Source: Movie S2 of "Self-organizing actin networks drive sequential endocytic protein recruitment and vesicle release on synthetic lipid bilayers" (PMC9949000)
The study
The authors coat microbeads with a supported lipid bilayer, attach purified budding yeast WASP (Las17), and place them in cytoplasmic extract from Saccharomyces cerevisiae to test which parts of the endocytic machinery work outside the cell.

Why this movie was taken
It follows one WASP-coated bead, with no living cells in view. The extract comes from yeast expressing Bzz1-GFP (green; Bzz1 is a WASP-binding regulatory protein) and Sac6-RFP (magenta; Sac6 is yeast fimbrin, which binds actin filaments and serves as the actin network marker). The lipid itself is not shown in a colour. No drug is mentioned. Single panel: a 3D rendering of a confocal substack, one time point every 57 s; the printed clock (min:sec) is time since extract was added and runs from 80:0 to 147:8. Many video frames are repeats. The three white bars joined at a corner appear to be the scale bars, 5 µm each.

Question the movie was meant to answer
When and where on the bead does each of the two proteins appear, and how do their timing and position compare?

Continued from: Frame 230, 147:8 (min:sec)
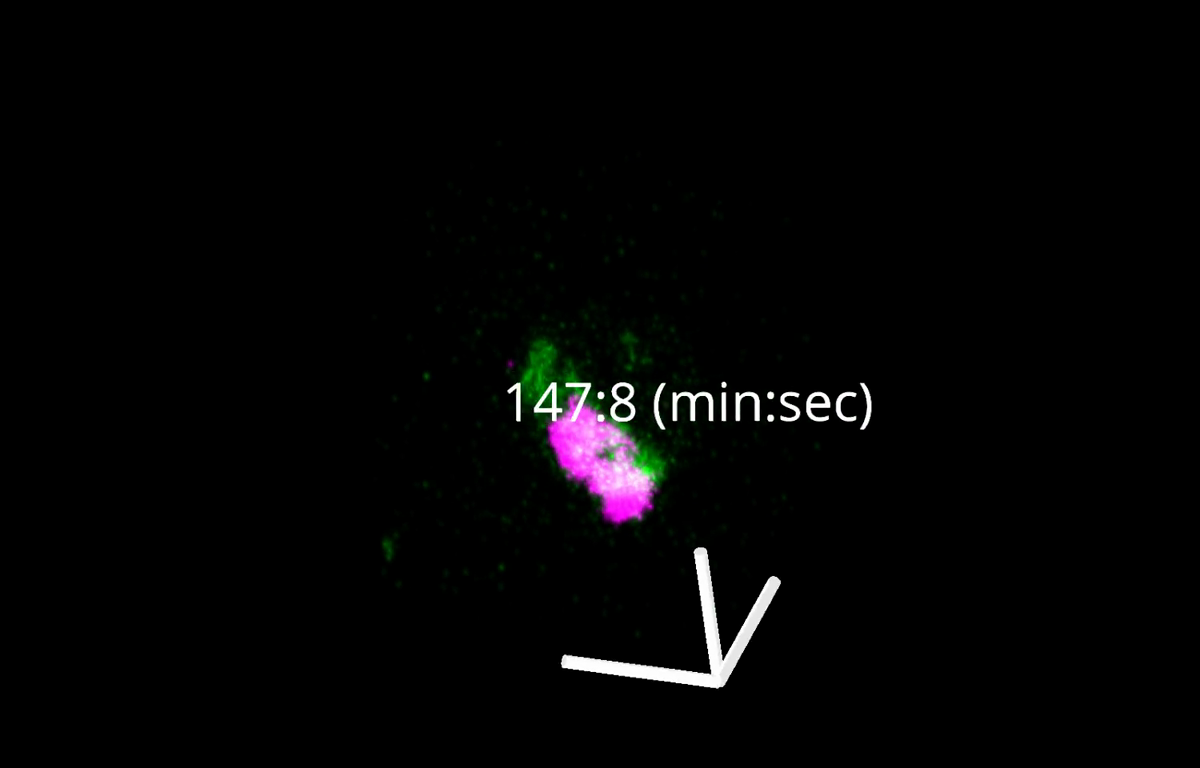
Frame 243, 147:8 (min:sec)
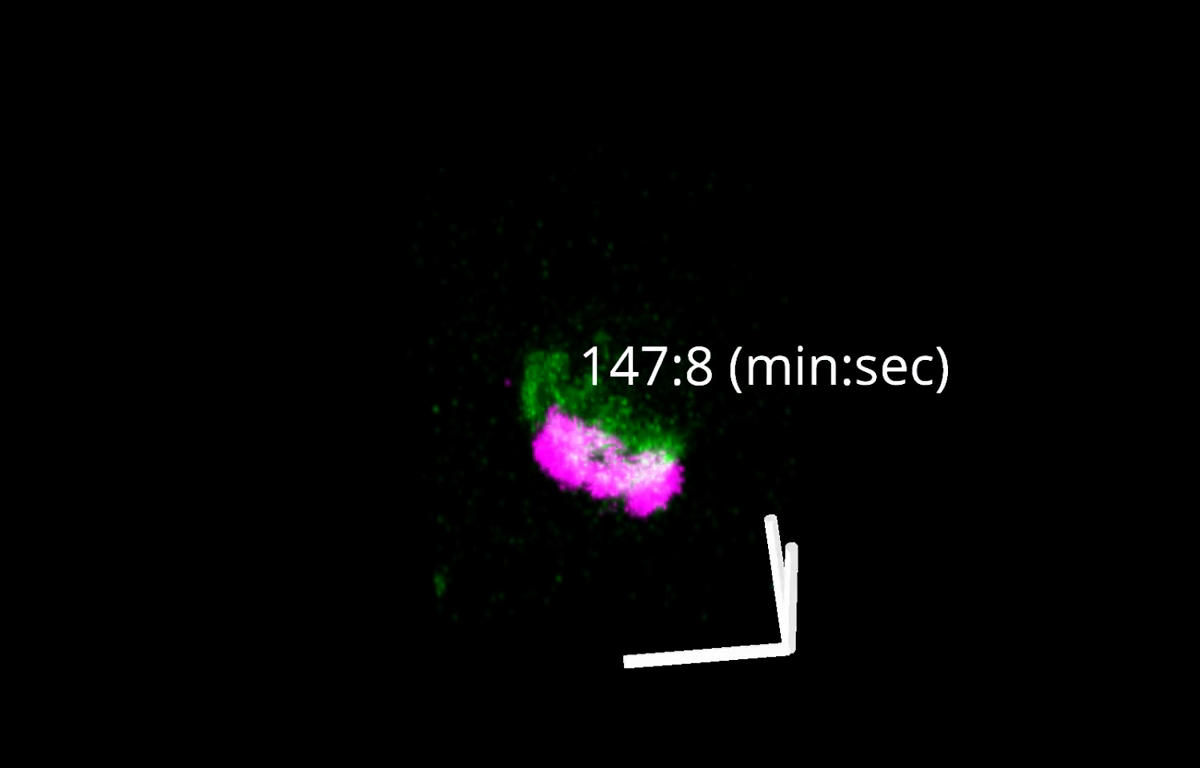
The reconstituted system is still held at 147:8, so nothing assembles or disassembles. The Bzz1 shell broadens again purely through the turn, confirming that its earlier narrowing was not dissociation.

This view gives the clearest evidence yet for layering along both actin networks. Bzz1 now spreads along one flank of the combined Sac6 band, overlap lies mostly toward that flank, and the opposite edge is nearly Bzz1-free. That fits Bzz1 staying near membrane-bound Las17 while crosslinked actin builds outward, although the bead surface itself is unseen and depth blur or a colour offset could exaggerate the separation. Bzz1 also continues past one end of the band without Sac6, again showing that its presence alone does not bring detectable network.

The two networks still line up as one bar, so this angle cannot show whether they touch. The Sac6-poor opening persists but looks smaller, as expected for a real gap seen more obliquely.

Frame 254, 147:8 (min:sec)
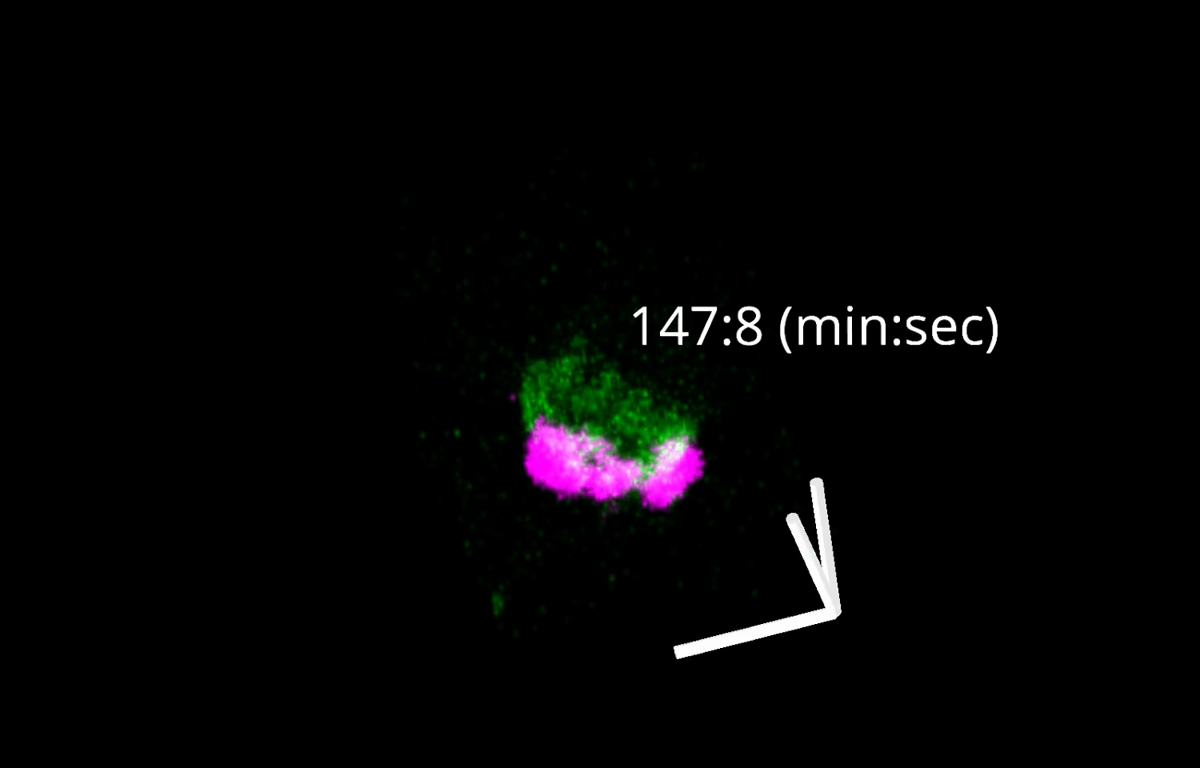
The reconstituted system remains held at 147:8, so the single actin bar opening back into two networks is the turn undoing their projected overlap, not a network breaking apart. A narrow cleft reappears between them, with Bzz1 running into it and little Sac6. This supports the earlier reading of two networks with Bzz1-coated surface between them, although a thin actin link at the cleft's base can't be excluded.

Both networks now show the same order side by side: the Bzz1 sheet borders one flank, overlap lies toward it, and the opposite edge is mostly Sac6. That two separate sites share this polarity fits each building crosslinked actin away from membrane-bound Las17, while Bzz1 stays near the membrane. Depth blur or a colour offset could still add to it, since both edges face the same way here.

The Sac6-poor opening in the second network persists, distinct from the cleft, so it is probably a defect within that network rather than the boundary between the two.

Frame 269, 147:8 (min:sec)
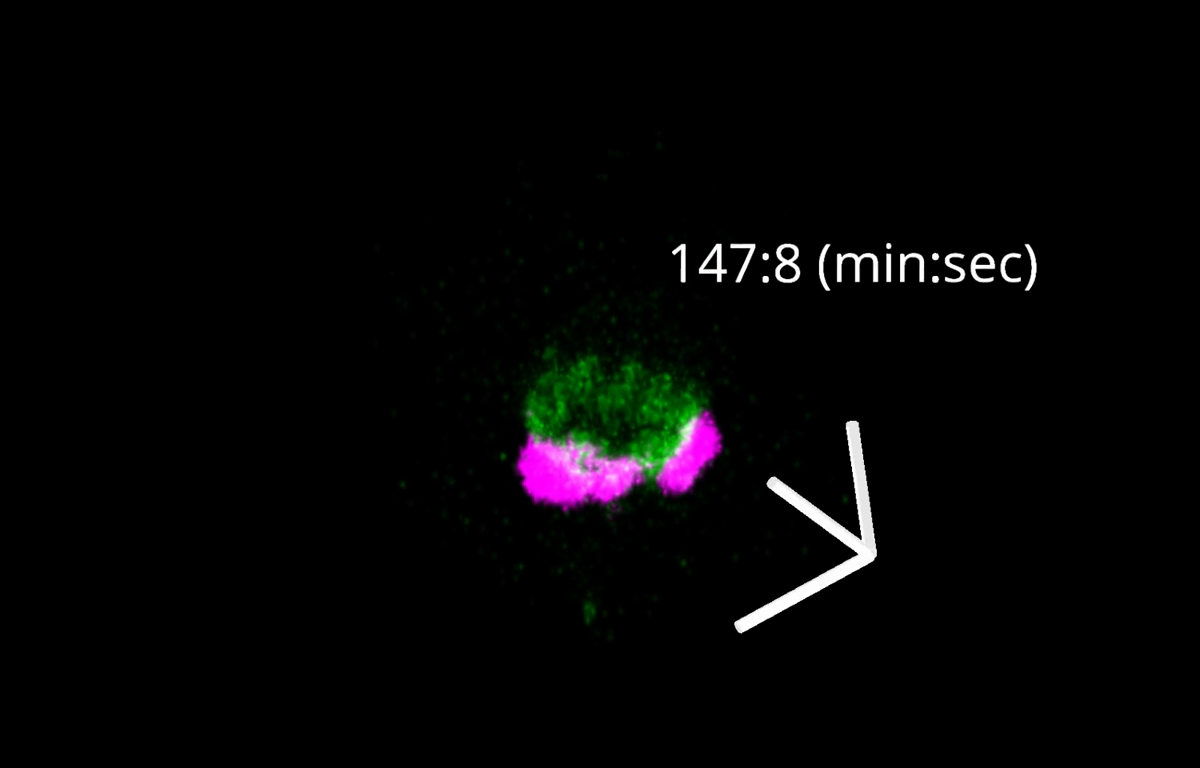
The reconstituted system is still held at 147:8, so the cleft widens between the two actin networks, and the Bzz1 shell rounds out, only because the bead keeps turning.

This view strengthens the layered reading. In the first network, overlap shrinks from a broad zone to a thin strip along the inner edge of a Sac6 crescent, so much of the earlier overlap was projection. The second network also has its overlap mainly on the Bzz1-facing side. The two outer Sac6 edges now point in clearly different directions, each away from the shell, which a single colour offset could not easily produce; depth blur may still contribute. This fits Bzz1 staying near membrane-bound Las17 while each site builds crosslinked actin outward.

Bzz1 fills the wider cleft with little Sac6, making a thick actin link there less likely. The Sac6-poor opening persists in the second network, now close to its inner, Bzz1-lined side.

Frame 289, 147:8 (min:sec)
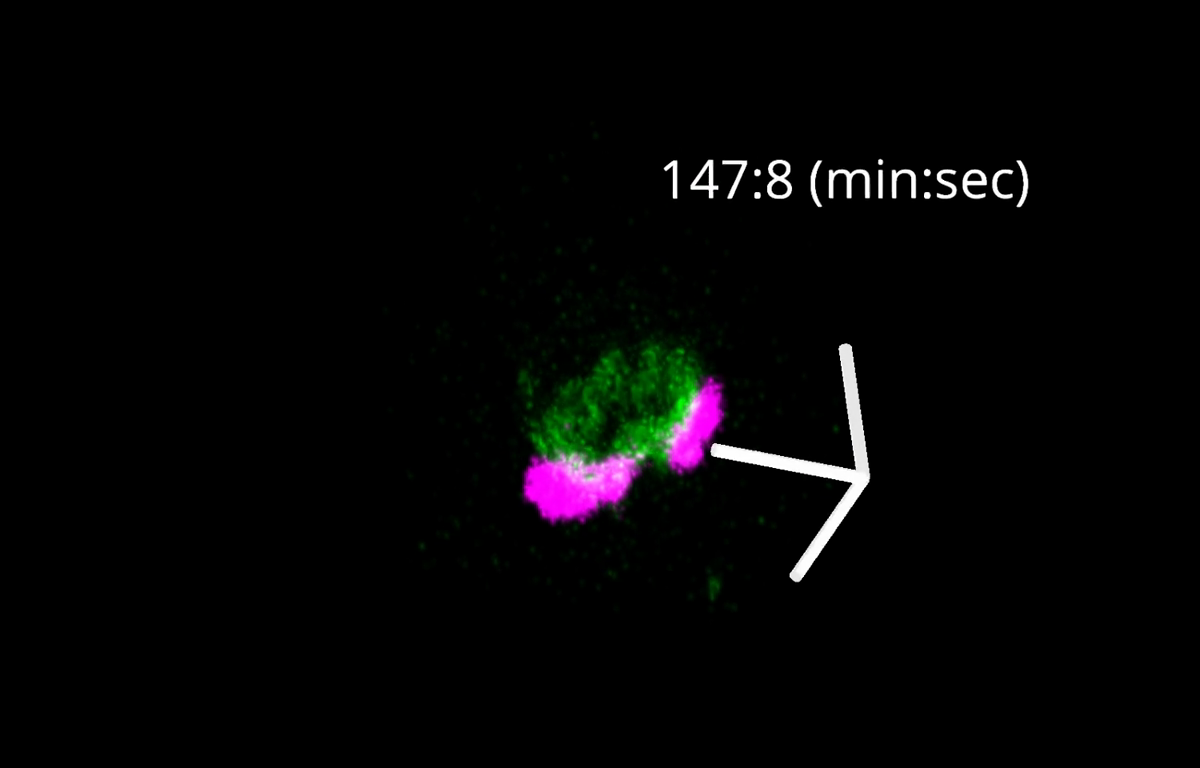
The reconstituted system is still held at 147:8, so the first actin network thinning and the second becoming shorter and more compact are the turn foreshortening them, not disassembly or contraction.

The layering survives another angle. In the first network, Bzz1 overlap stays on the shell-facing side of a narrow Sac6 bar, while its outer edge is nearly Bzz1-free. In the second, overlap is now confined mainly to the inner margin, beneath a thick, mostly Bzz1-free outer mass. This again fits Las17 holding Bzz1 near the membrane while crosslinked actin accumulates outward, though the thickness seen here mixes real depth with optical blur.

The cleft between the networks looks wider from here, about half a micrometre, and holds Bzz1 with only scattered Sac6 specks. This further supports separate sites, although a very sparse actin link would look the same.

The Sac6-poor opening is no longer distinct and blends into the second network's inner overlap. It may therefore be an indentation on the Bzz1-facing side rather than a hole right through, as I had suggested.

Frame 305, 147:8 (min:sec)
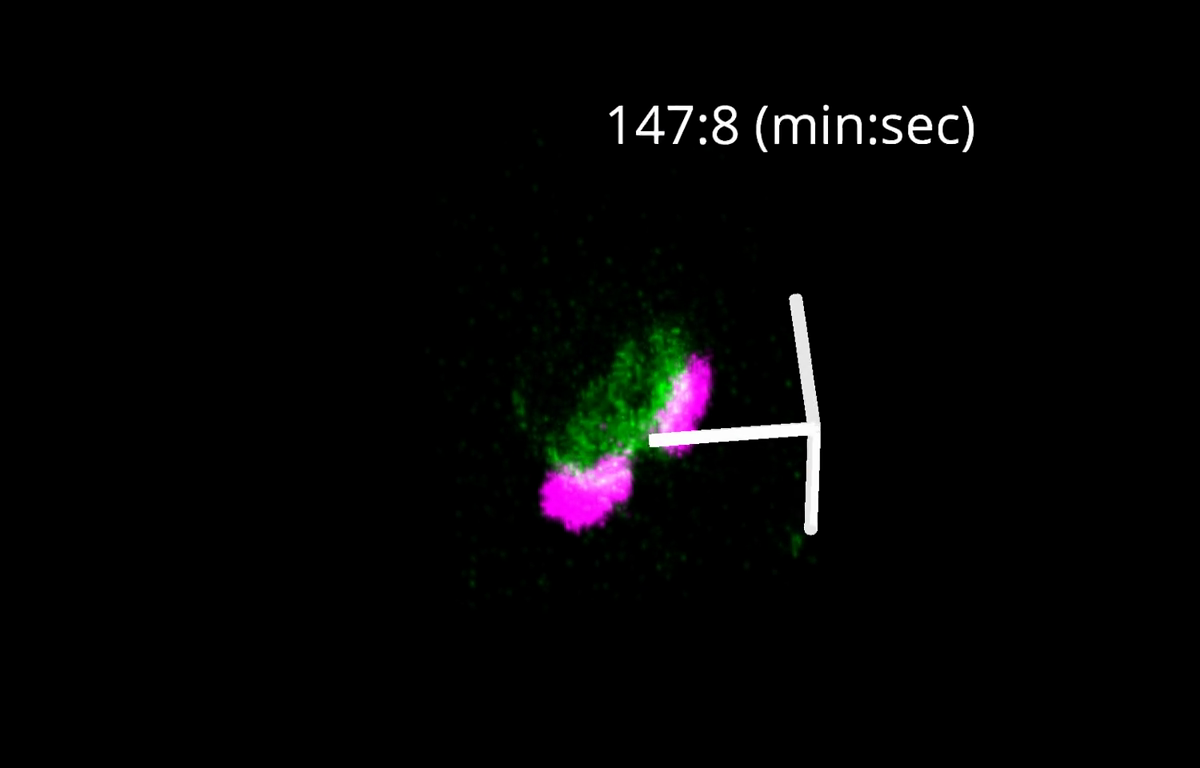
The reconstituted system is still held at 147:8, so no actin or Bzz1 is gained or lost. The Bzz1 shell narrows to an oblique strip, and the dark core closes, because the bead turns toward edge-on.

The second actin network stays thick as the shell narrows, with its overlap along the Bzz1-facing margin and a nearly Bzz1-free outer mass. A mound projecting from the surface would look like this, as expected if Las17 keeps nucleating filaments at the membrane and older crosslinked network is displaced outward. In the first network, overlap widens over the inner half while the outer edge stays mostly Sac6. The width of overlap therefore depends on viewpoint, but the inside-outside order does not.

Bzz1 still lies between the networks, although a scale bar now hides part of the cleft, so this view adds little about a thin actin link. The former opening remains merged with the second network's inner margin, which modestly favours an indentation.

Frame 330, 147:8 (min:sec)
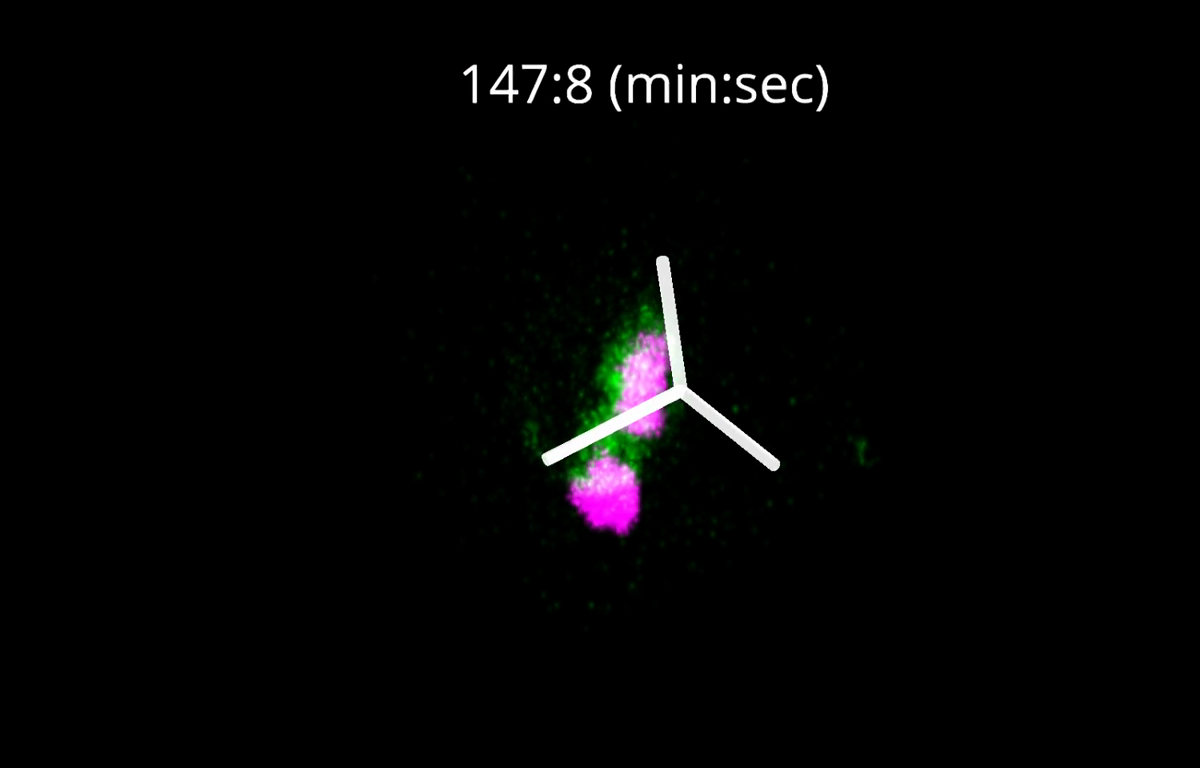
The reconstituted system is still held at 147:8, so the Bzz1 shell shrinking to a narrow strip, and the second actin network becoming rounder, are the turn, not loss of Bzz1 or contraction of actin.

The two networks now behave differently. Overlap spreads across almost the whole first network and its Bzz1-poor outer edge disappears, probably because we look through its actin along the outward direction, with Bzz1 lying in line with it. My last note was therefore too strong: the inside-outside order can also be hidden by viewpoint. The second network still shows overlap toward the shell and a nearly Bzz1-free far side. A uniform colour offset would shift both alike, so this difference better fits each site building crosslinked actin outward from its own part of the curved Las17 surface.

Bzz1 remains in the gap with little Sac6, again supporting two sites, although a scale bar crosses there.

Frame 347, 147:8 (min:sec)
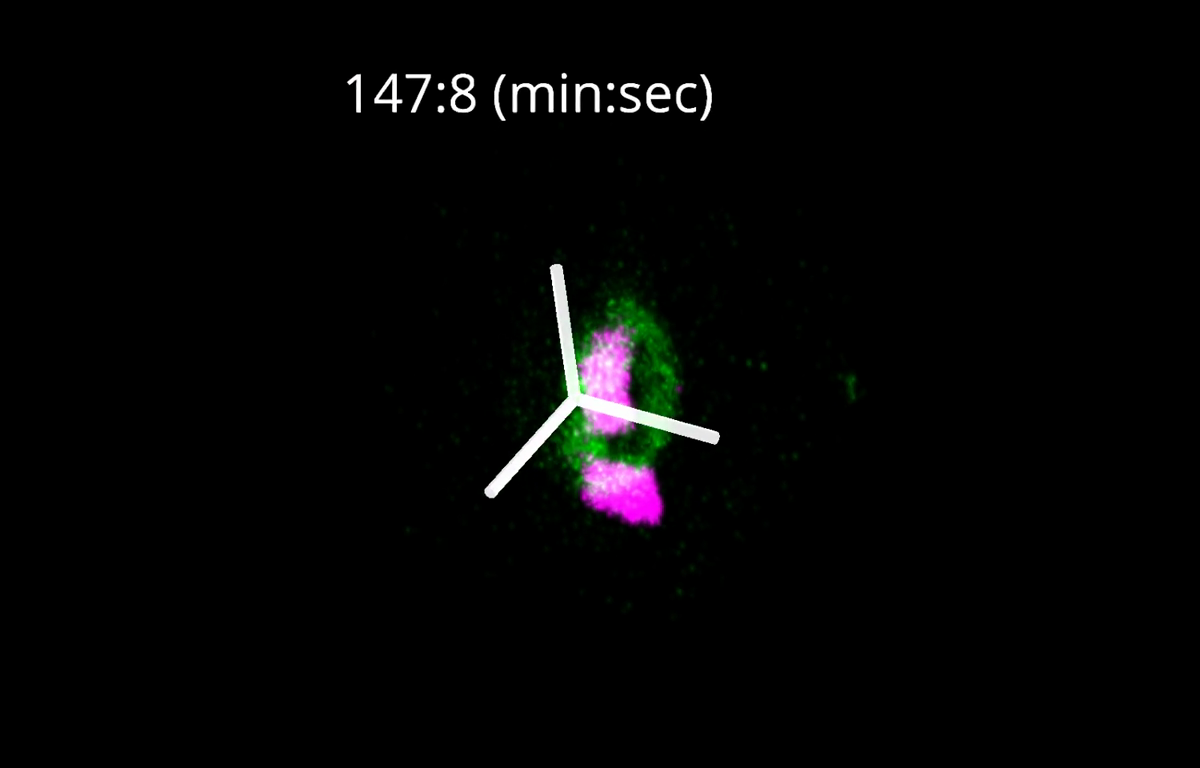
The reconstituted system is still held at 147:8, so no protein is recruited or lost. The narrow Bzz1 strip opens into a ring around a dark core, confirming that its shrinkage was an edge-on view. The Bzz1 on the far, patch-free side is dim but continuous, again without clear Sac6, so the regulator still occupies surface where no network is detectable.

The first actin network now falls across one side of the ring and borders the dark core. It cannot be growing into a solid bead, so it probably lies in front of or behind the core, as expected for actin built outward from a curved Las17 surface and seen nearly along that direction. Its extensive overlap with Bzz1 is thus weak evidence for mixing.

The second network keeps overlap on its shell-facing side and a nearly Bzz1-free outer mass, the clearer sign of layering here. Bzz1 also still fills the gap between the two networks, with little Sac6.

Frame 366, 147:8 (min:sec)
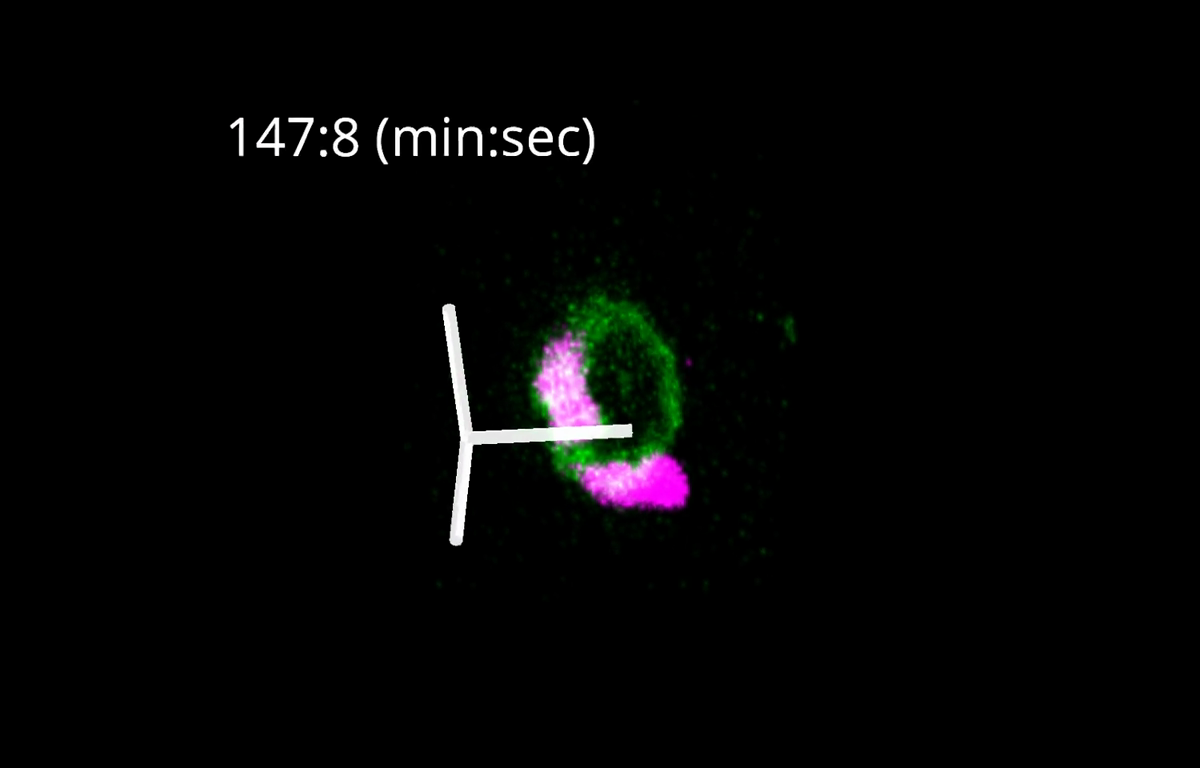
The reconstituted system is still held at 147:8, so the Bzz1 shell opening into a wider ring, and the first actin network sliding off the core toward its rim, are only the turn.

This supports my last reading: the first network now curves along the shell, as expected for actin built on Las17-coated surface in front of or behind the core. Overlap still covers most of it, and a little Bzz1 shows along its outer edge, so inside-outside order cannot be read there. In the second network, overlap now occupies one end and part of the shell-facing side, while the Bzz1-poor mass lies mainly at the other end. Its separation therefore looks partly sideways here, making this view weaker evidence for purely outward layering.

On the patch-free side, Bzz1 sharpens into a thin rim without a Sac6 band, consistent with Bzz1 held at the membrane. The gap between networks also keeps its Bzz1.

